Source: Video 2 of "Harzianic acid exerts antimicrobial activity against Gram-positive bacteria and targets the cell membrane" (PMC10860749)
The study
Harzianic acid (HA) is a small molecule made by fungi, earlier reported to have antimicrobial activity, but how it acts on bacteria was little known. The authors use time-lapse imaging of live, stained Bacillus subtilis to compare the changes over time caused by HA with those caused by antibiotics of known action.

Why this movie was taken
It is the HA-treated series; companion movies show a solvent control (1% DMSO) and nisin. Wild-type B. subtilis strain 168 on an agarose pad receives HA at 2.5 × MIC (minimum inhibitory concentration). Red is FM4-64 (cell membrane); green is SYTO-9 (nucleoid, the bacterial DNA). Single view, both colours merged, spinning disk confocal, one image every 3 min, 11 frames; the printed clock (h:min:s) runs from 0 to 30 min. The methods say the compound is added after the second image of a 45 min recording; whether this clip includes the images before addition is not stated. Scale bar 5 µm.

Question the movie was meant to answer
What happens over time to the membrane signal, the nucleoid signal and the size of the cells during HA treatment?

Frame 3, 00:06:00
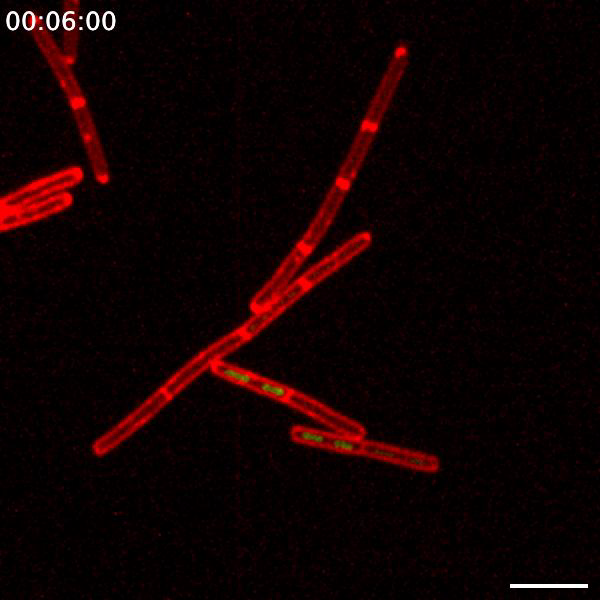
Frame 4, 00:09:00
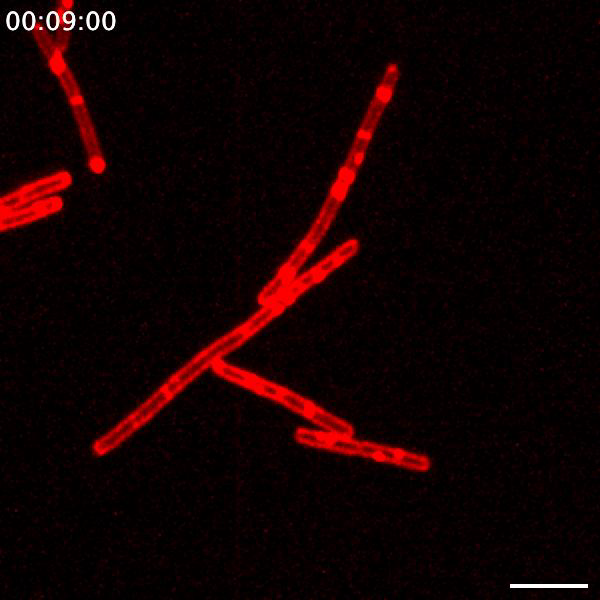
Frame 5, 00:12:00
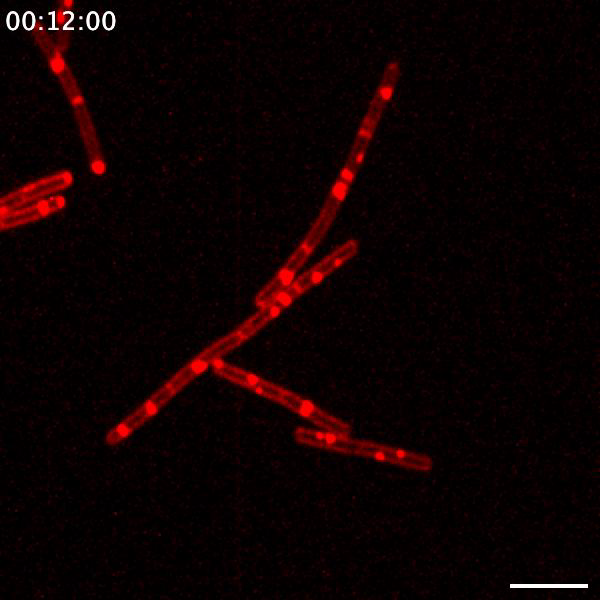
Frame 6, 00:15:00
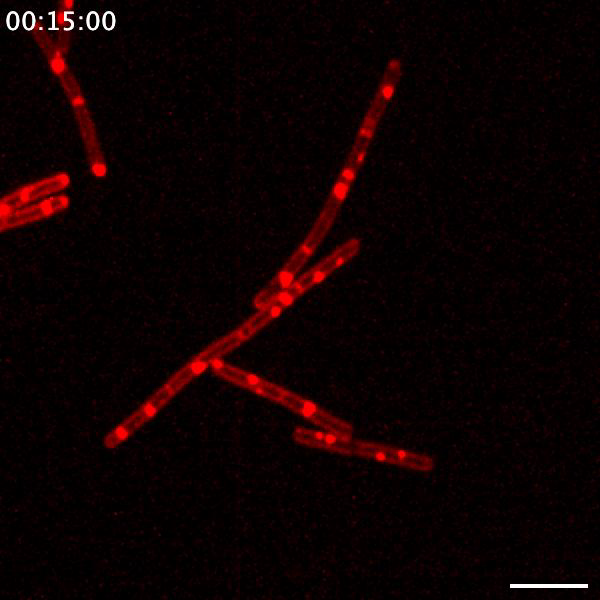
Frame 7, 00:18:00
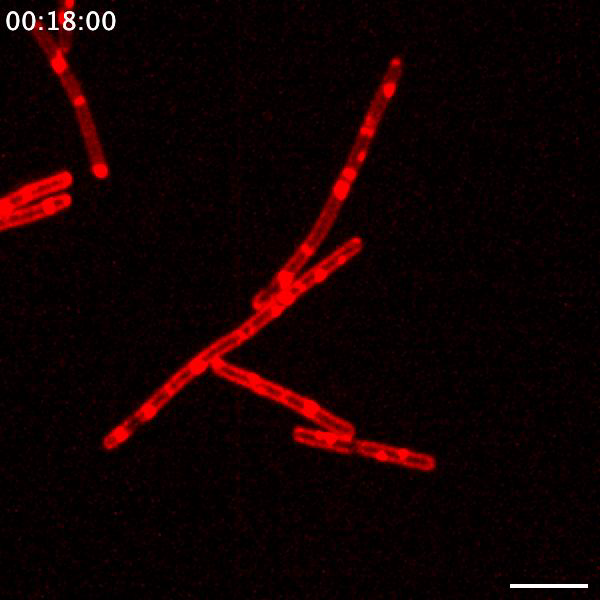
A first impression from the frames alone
Membrane failure alone should not empty nucleoids of SYTO-9, yet every nucleoid goes dark. Frames show SYTO-9 fading at 6 min, gone by 9 min and never returning, while outlines persist. Established: SYTO-9 normally enters cells with damaged membranes and stains their DNA, which is why live/dead staining needs a second dye to suppress it. So a leaky membrane does not by itself explain the dark nucleoids. Inference: loss of potential-driven dye accumulation, DNA loss or decompaction, quenching by the compound, or entry of the cationic FM4-64, which could quench or compete with SYTO-9. The last would make green loss a report of FM4-64 entry rather than of DNA. The reported similar loss with nisin favours a general consequence of membrane failure over a compound-specific DNA effect.

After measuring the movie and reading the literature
DNA dye goes dark, but DNA stays
Bacteria treated with harzianic acid lose their green DNA stain cell by cell within minutes, but the same laboratory had already shown with a second DNA stain that other membrane-active drugs dim this dye without removing the DNA, so the dark nucleoids most likely report a failing membrane.

The decisive test, SYTO-9 with a second DNA label or a potential probe in HA-treated cells, is missing and cannot be run from these movies. What follows is therefore a well-supported explanation, not a proof.

The dark nucleoids are real. There are 33 stained nucleoids at 3 min, 9 remnants at 6 min (4 clear, 2 dim, 3 traces) and none at 9 min. Mean green in cells falls from 47.6 to 3.9 to 2.2 against a constant background. The solvent control brightens, so bleaching and dilution alone fail. The one nisin movie shows the same loss within one 3 min step.

The loss belongs to each cell. At 6 min, in 2 of 2 chains with clear green left, intensity steps at the septum. This permits a test of the proposed FM4-64 effect: red core/wall ratios match between dark and green partners in 2 of 2 pairs (0.59 v 0.58, 0.58 v 0.55). A slight rise from 3 min occurs in all four of those halves, green included, and not in the other dark chains measured. This gives FM4-64 entry no support, though a low level would be missed.

The source paper removes most of the puzzle. After HA, SYTOX Green stains nucleoids beside FM4-64, so DNA is present and can be lit. HA releases DiSC3(5) within about a minute at 2 x and 5 x MIC, though not clearly at 1 x. The group's method paper met the same anomaly: CCCP dimmed SYTO-9 within 3 min with DAPI unchanged in the same cells, and they concluded that SYTO-9 fluorescence, not the nucleoid, is lost. So the first reader's premise is fair, and depolarisation, one of its listed alternatives, is the likeliest; the step from potential to dye remains inferred.

One less ordinary detail remains. In 5 of 5 measured cells, length had not fallen when green was first lost; 3 of 4 followed further then shrank 12-14%, one hardly at all. Fig. 1D shows the lag for one cell, while the text ties aggregates to nucleoid loss. Against a clean two-step order, one dark cell has a small red spot at 6 min, lower-left cells have weak spots at 9 min, and that frame is saturated. With one field, 3 min sampling and an unknown moment of contact, I give it 20%. Overall: a real, already explained dye behaviour of low novelty.

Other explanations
1. DNA loss: about 2%. For: all nucleoids vanish. Against: SYTOX Green nucleoids after 15 and 60 min HA; these are other cells, not the filmed ones.
2. FM4-64 entry quenching or displacing SYTO-9: about 5%. For: both dyes present; spectra could overlap (established knowledge); a small red spot in one dark cell at 6 min; slight core/wall rise in four halves. Against: that rise is the same in green and dark halves (2 of 2 pairs); no rise in lower-left, upper; SYTOX Green stays bright beside FM4-64. Low levels of weakly fluorescent cytoplasmic FM4-64 would be missed. The SYTO-9-alone test does not exist here.
3. HA quenches or competes with SYTO-9: about 5%. For: HA is yellow; competition untested. Against: maxima 244 and 363 nm; nisin and CCCP act alike.
4. Dilution by the added medium alone: about 2%. 400 uL LB is added, but by the methods the DMSO control is treated alike and brightens.
5. Bleaching, focus or display rescaling: below 1%: neighbours in one image differ, background constant.

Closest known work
Nearest: PMC9249789 (opened; text, its figures not seen). Same lab, strain, dyes and pad assay. Same: abrupt SYTO-9 loss with CCCP, triclosan and nisin, called unexpected; DAPI co-stain shows nucleoids are not lost. Differs: no HA; growth arrest and SYTO-9 loss are called simultaneous, and membrane blobs with nisin are reported after the loss. Left as new: only the per-cell lag in HA, itself visible for one cell in source Fig. 1D.
PMC4337318 (opened): SYTO-9 alone stains live and isopropanol-dead S. aureus equally, and the signal falls 4-8% per 5 min; supports the first reader's premise.
PMC6663011 (opened): melimine/Mel4 on S. aureus; many PI-positive cells stay SYTO-9 high. Other drugs and species.
PMC7494787 (opened): species dependence of SYTO-9; no depolarisation test in the passages read.

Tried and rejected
Whole-field red as FM4-64 uptake: rejected, red flickers and saturates. Straight-line core values: rejected, chains bend; replaced by a two-wall fit. First nisin green means included time stamp and scale bar; redone. Cell area as shrinkage: rejected, follows red brightness. Short-chain span in a check is constant at 164 because the traced line ends inside the chain; not used. Halves of the short and lowest chains after 6 min: septum not separable from foci, not counted. My earlier statement that foci appear only after darkening, and that cells darkening later collapse earlier, is withdrawn: small early spots exist and the 9 min frame saturates. Searches for a SYTO-9 versus potential test found none besides PMC9249789.

